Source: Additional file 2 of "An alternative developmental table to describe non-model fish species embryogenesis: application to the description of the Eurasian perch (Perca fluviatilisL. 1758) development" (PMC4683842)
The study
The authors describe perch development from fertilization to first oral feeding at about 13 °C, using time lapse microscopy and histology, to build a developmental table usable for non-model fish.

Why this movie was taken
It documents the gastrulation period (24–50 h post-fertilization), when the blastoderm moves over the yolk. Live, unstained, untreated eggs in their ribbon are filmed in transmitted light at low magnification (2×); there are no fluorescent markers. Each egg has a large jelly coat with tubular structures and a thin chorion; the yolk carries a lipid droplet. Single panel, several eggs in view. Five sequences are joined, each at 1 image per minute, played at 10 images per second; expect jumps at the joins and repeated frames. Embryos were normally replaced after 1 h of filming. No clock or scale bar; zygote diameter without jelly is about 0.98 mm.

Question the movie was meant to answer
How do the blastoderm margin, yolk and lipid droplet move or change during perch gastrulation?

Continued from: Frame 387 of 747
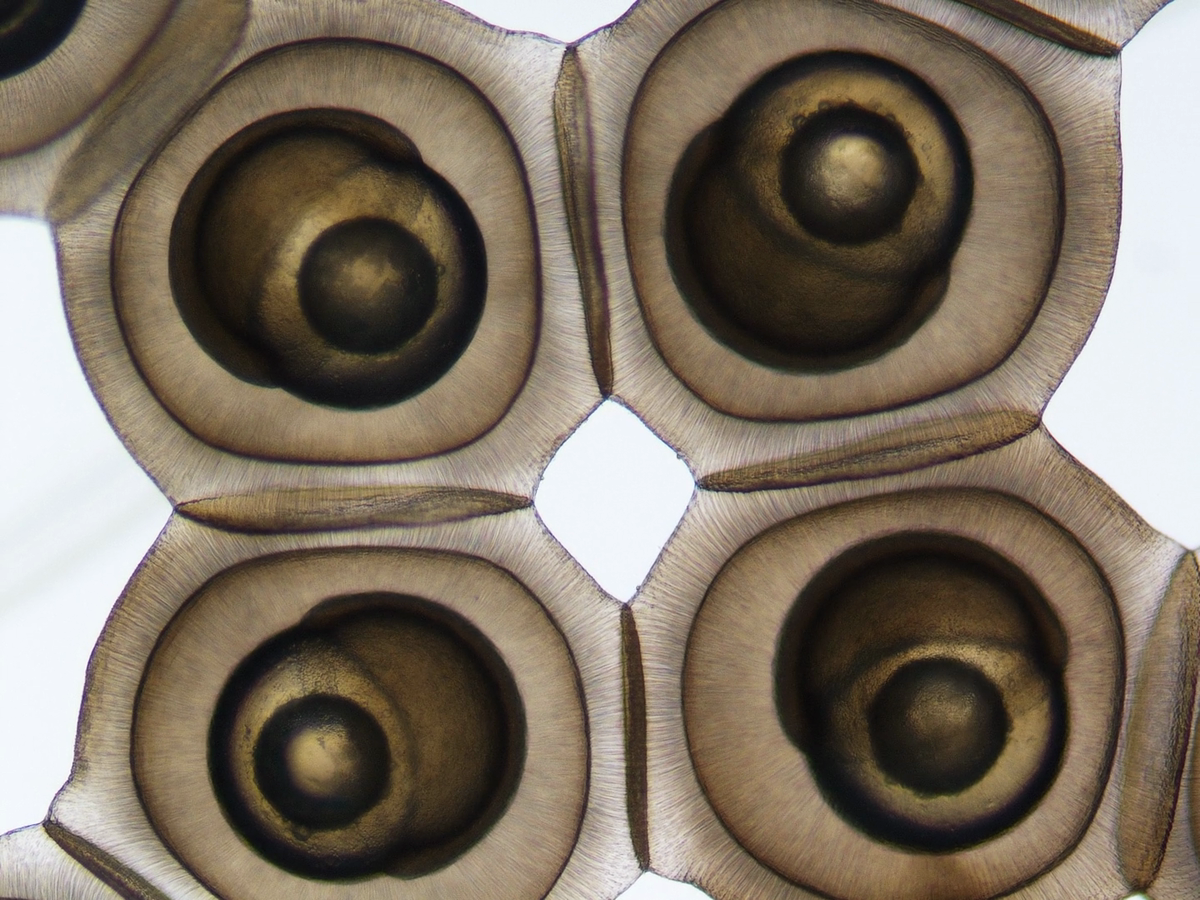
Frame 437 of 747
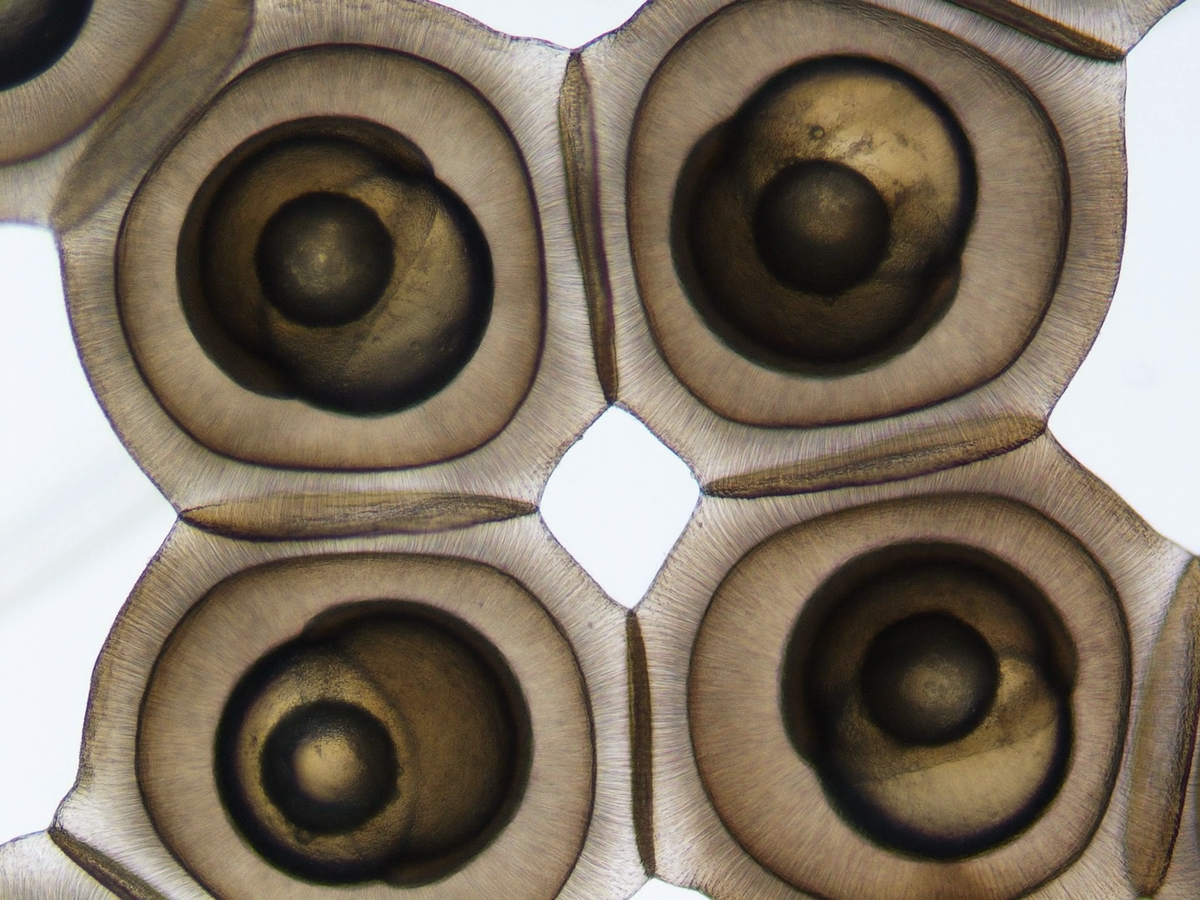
The lipid droplet abruptly changes position in three embryos, a different behaviour from slow epiboly. The lower-right droplet moves first and both upper ones follow, nearly together. Each creeps at first, then covers most of its path in about 5–10 minutes. Each travels nearly a fifth of the embryo's diameter toward the blastoderm, overlaps the cell-covered region and ends near the embryo's centre as viewed. The upper two are still moving as the interval ends, and the lower-left droplet stays put.

Meanwhile the marginal steps advance only a few degrees and the thin granular front runs on undisturbed. Several small satellites in the upper-right embryo remain near the droplet's old position. The droplet therefore slid through the yolk rather than being carried by a rotating egg. Its departure uncovers the front as a nearly straight edge against clear yolk. That front may be enveloping layer or yolk syncytial layer.

Buoyant lipid probably rises to the highest point once its attachment to surface cytoplasm yields; in hake eggs, whose droplet floats free in the yolk, it moves upward whenever the egg is turned [PMC10959951]. Advancing tissue might loosen it, but margin pushing is not shown. My earlier picture of a nearly stationary droplet therefore held only until now.

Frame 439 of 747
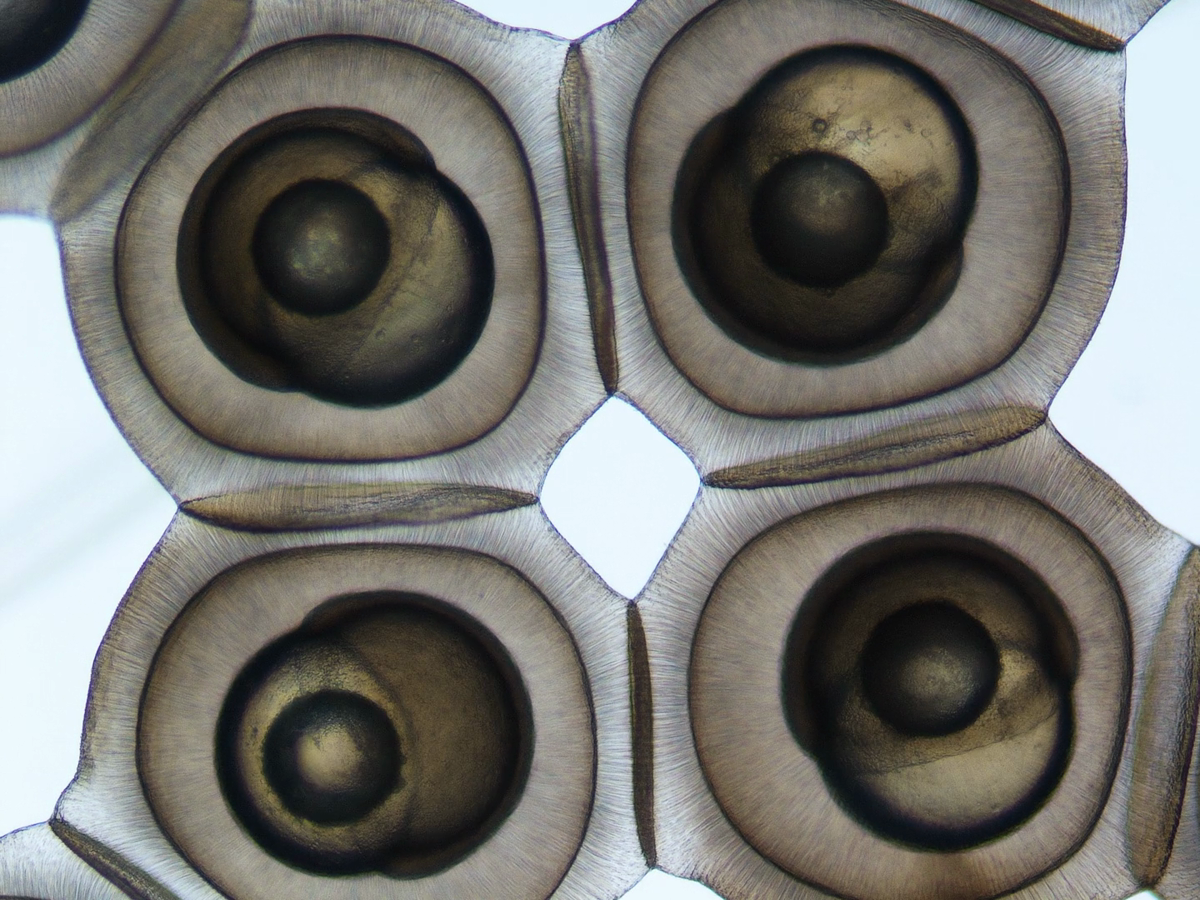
The embryos show no clear new step in epiboly here. The whole ribbon shifts slightly and the lighting changes between nearly adjacent frames, so this is probably another join with an unknown, likely short, gap. The marginal steps, the opaque crescent and the nearly straight granular edge keep their places relative to the yolk, within a degree or two.

The lipid is finishing its move. The two upper droplets, still sliding before the join, now lie slightly further toward the blastoderm, by about 2% of the embryo's diameter, while the lower-right one, which slid first, stays where it had stopped. All three rest near the embryo's centre as viewed, overlapping the cell-covered region, whereas the lower-left droplet keeps its old position beyond the thick rim. No droplet springs back, as expected if each rose to a new stable position. A lasting tilt of the eggs fits less well, because the granular edge and steps did not swing with the droplets. Internalization and a shield remain unresolved.

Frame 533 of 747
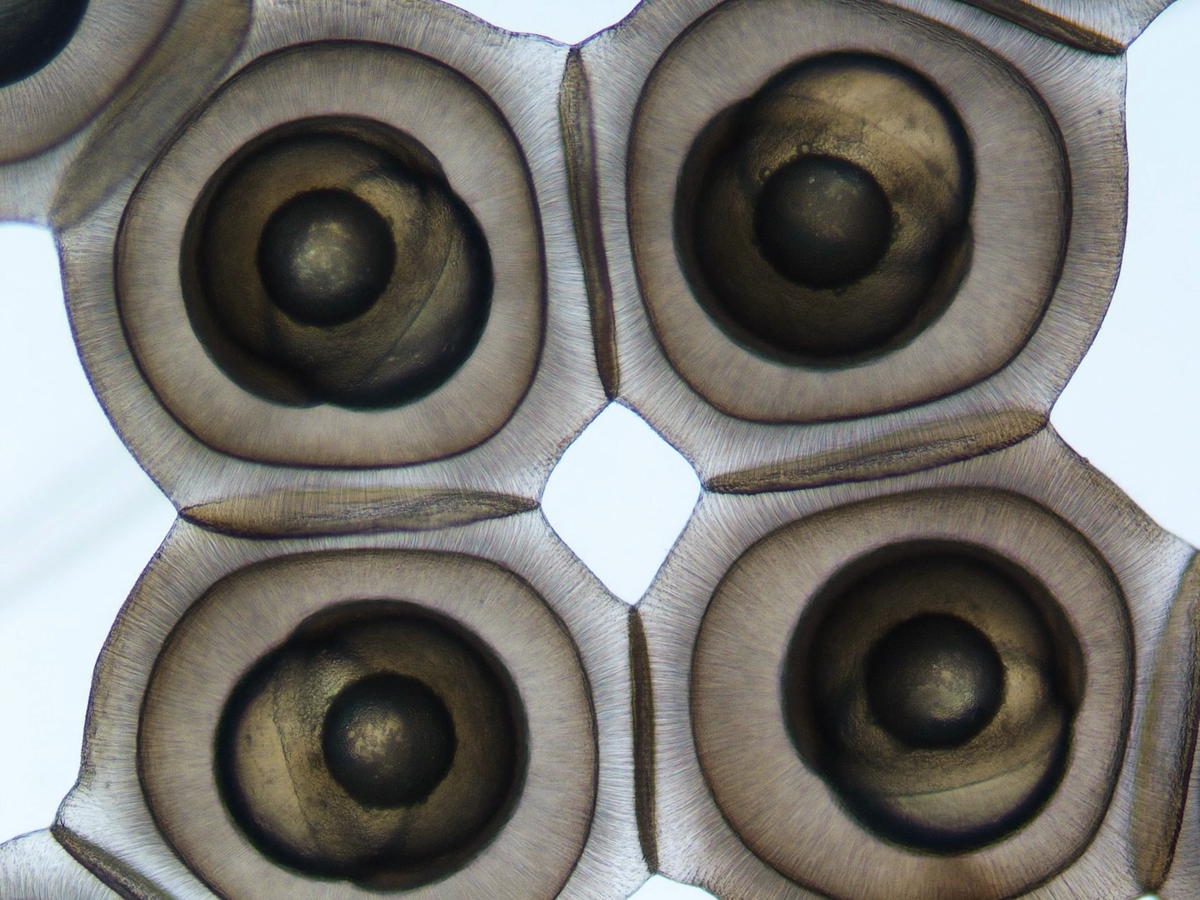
The fourth lipid droplet has now shifted too, while epiboly carries on. In the lower-left embryo the droplet creeps for about ten minutes, then slides toward the blastoderm in about 8 minutes, covering a fifth of the embryo's diameter. The marginal step and the granular patch beside it barely move, so the lipid slipped through the yolk rather than the egg tilting. The slides came at separate times, apart from the nearly simultaneous upper pair, which argues for each droplet losing a local attachment and rising, rather than one disturbance of the ribbon. In the upper-right embryo a large satellite left behind by the slide drifts after the droplet and rejoins its rim, as a second buoyant body would. All four droplets then start to drift very slowly back toward the yolk pole, by about 1–2% of the embryo's diameter.

The clear yolk narrows steadily. A thin, nearly straight granular edge advances away from the cap in all four embryos, faintest in the upper-right one, and the marginal steps close another 8–10° on the yolk pole in about 80 minutes. The edge runs ahead of the thicker lip, so it may be the enveloping layer or yolk syncytial layer leading the deep cells, as in zebrafish. Internalization and a shield remain unresolved.

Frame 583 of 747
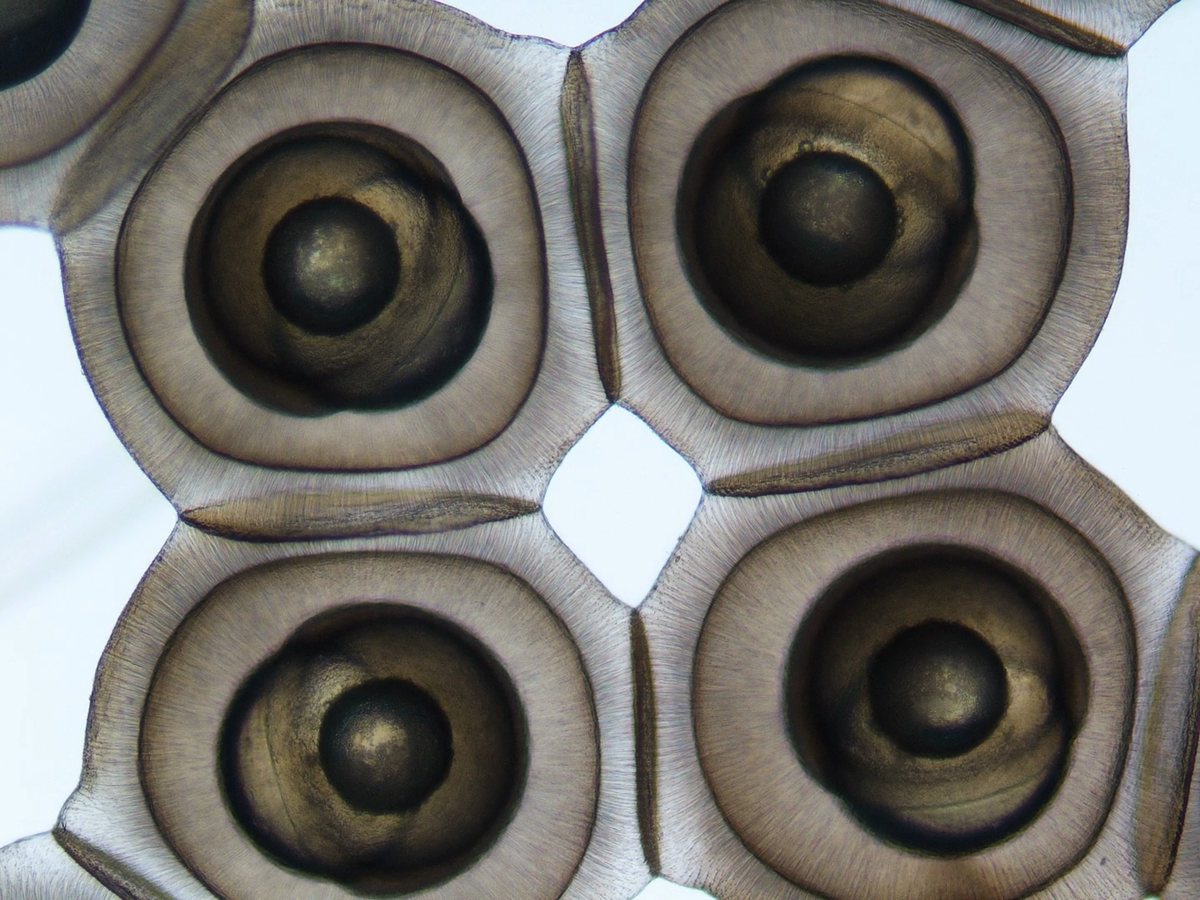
Epiboly continues steadily, with the thin leading edge closing in on the yolk pole opposite the cap. The edge advances gradually in all four embryos, faintest in the upper-right one, leaving a smaller clear yolk patch ahead of it. The opposite marginal steps converge by about another 5°, as expected of a ring that is past the yolk's equator and shortening. The bulge of uncovered yolk beyond the ring begins to flatten as the ring moves over it.

The thicker lip follows, and a broad, granular, brown belt lies between it and the edge. This supports a thin layer leading thicker tissue. The curved boundary nearer the cap has stopped advancing, so it cannot mark the same front as the lip. It may be the rear border of a thickened marginal belt, or the rim on the far side of the embryo. In zebrafish, once the margin is past the equator, a contractile actomyosin belt in the yolk syncytial layer ahead of the enveloping layer helps draw it closed [PMC8585776]. Perch may do likewise.

All four droplets keep close to their new positions but continue a slow drift toward the yolk pole, by up to 1–1.5% of the embryo's diameter. Internalization and a shield remain unresolved.

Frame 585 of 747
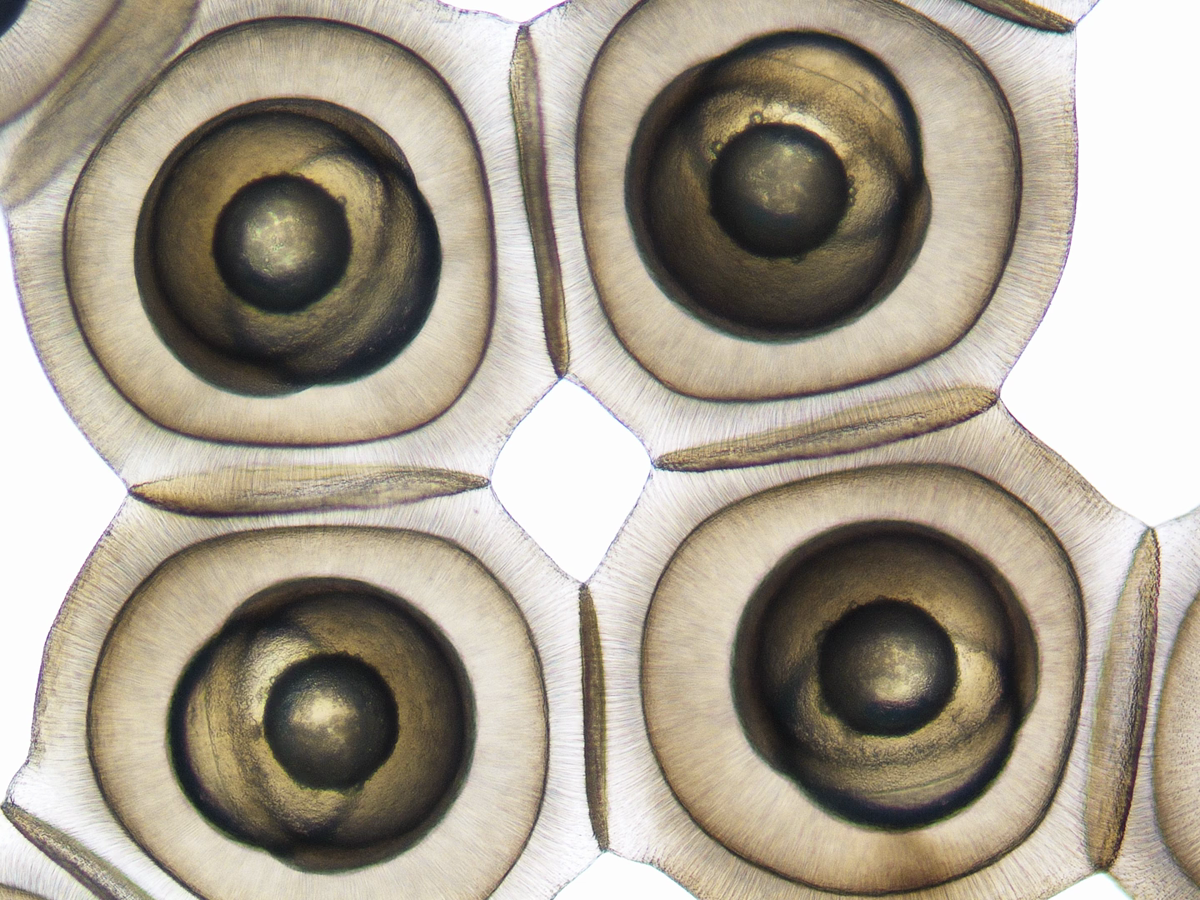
Epiboly has stepped forward across what is probably another join. The whole ribbon shifts together and the lighting brightens, but the steps where the thick lip meets the yolk also lie about 5° nearer the yolk pole in all four embryos, and the shaded ridge behind the leading edge has moved the same way. Lighting alone is unlikely to move both in embryos facing different ways, so the gap was probably something like half an hour to an hour. The thin edge is visible closer to the pole in three embryos and is too faint to judge in the upper-left one.

All four droplets remain near the centre of their embryos as viewed, shifted by about 1% of the diameter toward the yolk pole. The eggs came through the interruption without rolling, and the lipid neither slid again nor returned to its first position, which fits a stable, buoyant resting position.

The brighter light shows the granular belt more clearly, bounded by a curved, shaded ridge in all four embryos. That ridge may be the thickened rim of deep cells, possibly a germ ring, trailing the thin layer. Its clarity comes from the lighting, so it does not show new thickening, and internalization and a shield remain unresolved.

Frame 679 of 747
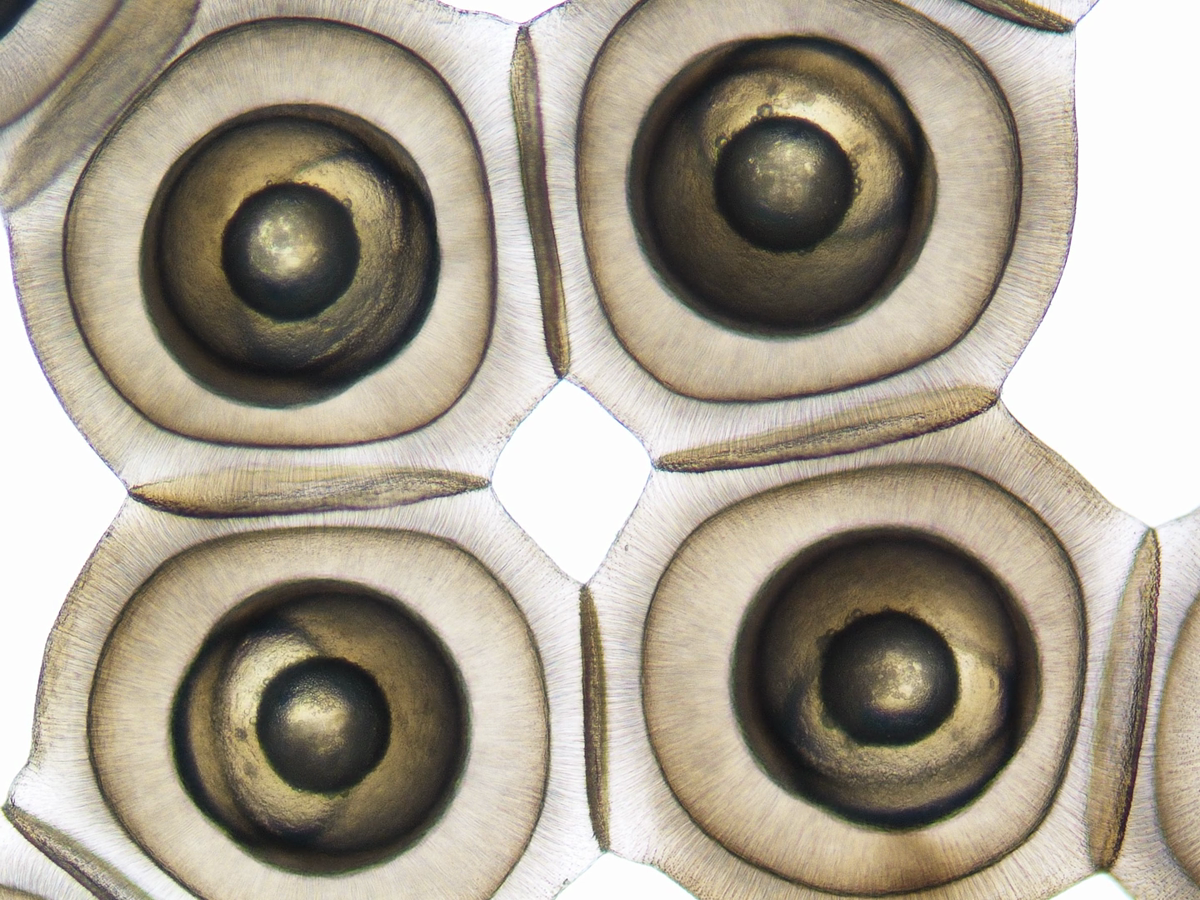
Epiboly is entering its late phase and the margin speeds up: the thin leading layer has probably almost covered the yolk pole, and the thicker rim is following. The marginal steps close 16–19° on the yolk pole in about 80 minutes, roughly twice the previous pace. In both lower embryos and the upper-right one the fine edge creeps toward the pole during the first half of this interval, then becomes lost at the embryo's outline. Closure may be complete or may continue out of view, since the pole is seen side-on. The curved ridge shifts the same way in all four embryos, narrowing the belt ahead of it, which strengthens the reading of a trailing deep-cell rim.

The notches between cell cap and yolk do not simply fade: they slide toward the pole while growing shallower, and the last bulge of uncovered yolk flattens, leaving rounder outlines. The thick sheet is probably wrapping the remaining yolk, while ring constriction may be drawing it closed.

Droplets stay near each embryo's centre, and satellites persist, but each droplet drifts about 1.5–2.5% of the diameter toward its own yolk pole. Yolk redistribution or slow tilting could do this. Internalization and a shield remain unresolved.

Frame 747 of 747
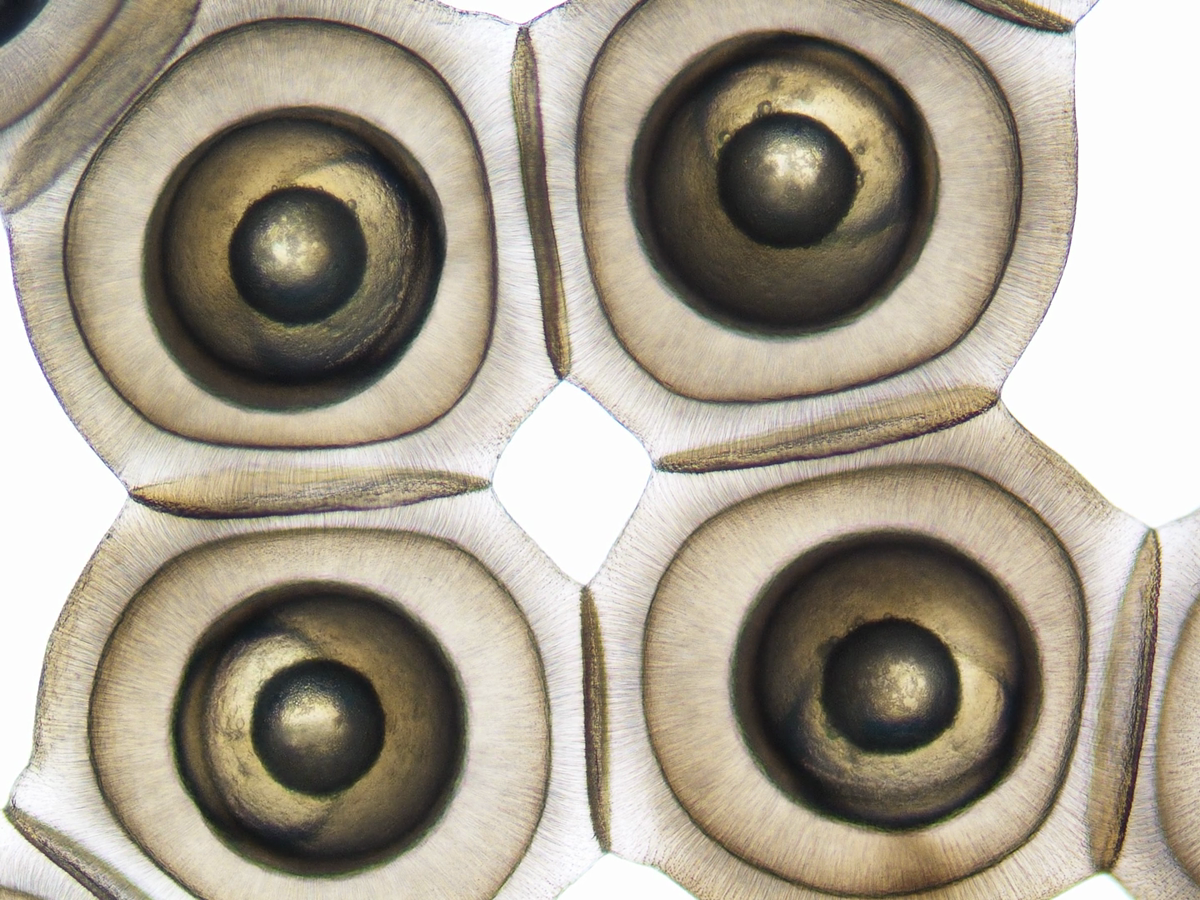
The thick, trailing rim of the blastoderm keeps advancing toward the yolk pole, clearest in the lower-left embryo. Its curved ridge creeps steadily outward and the belt ahead of it narrows to a thin crescent. The belt narrows in the other three embryos as well. The marginal notches remain traceable in the two lower embryos, where they close to about 25° from the yolk pole; in the upper two they are too shallow to follow. The pole lies at the embryo's outline, so closure of the yolk plug is not shown; epiboly is late but not demonstrably complete. Ring constriction, as in zebrafish, could drive this final phase, but it is not visible.

The droplets keep drifting very slightly within their yolks, by about 1% of the diameter or less, each toward its own yolk pole, although the eggs face different ways. That shared, gradual direction fits yolk being redistributed as tissue envelops it, or slow tilting as cell mass shifts; neither is proven.

Overall, the margin crosses most of the yolk slowly and gains speed late, whereas the large droplet shifts were brief. Internalization and a shield remain unresolved.

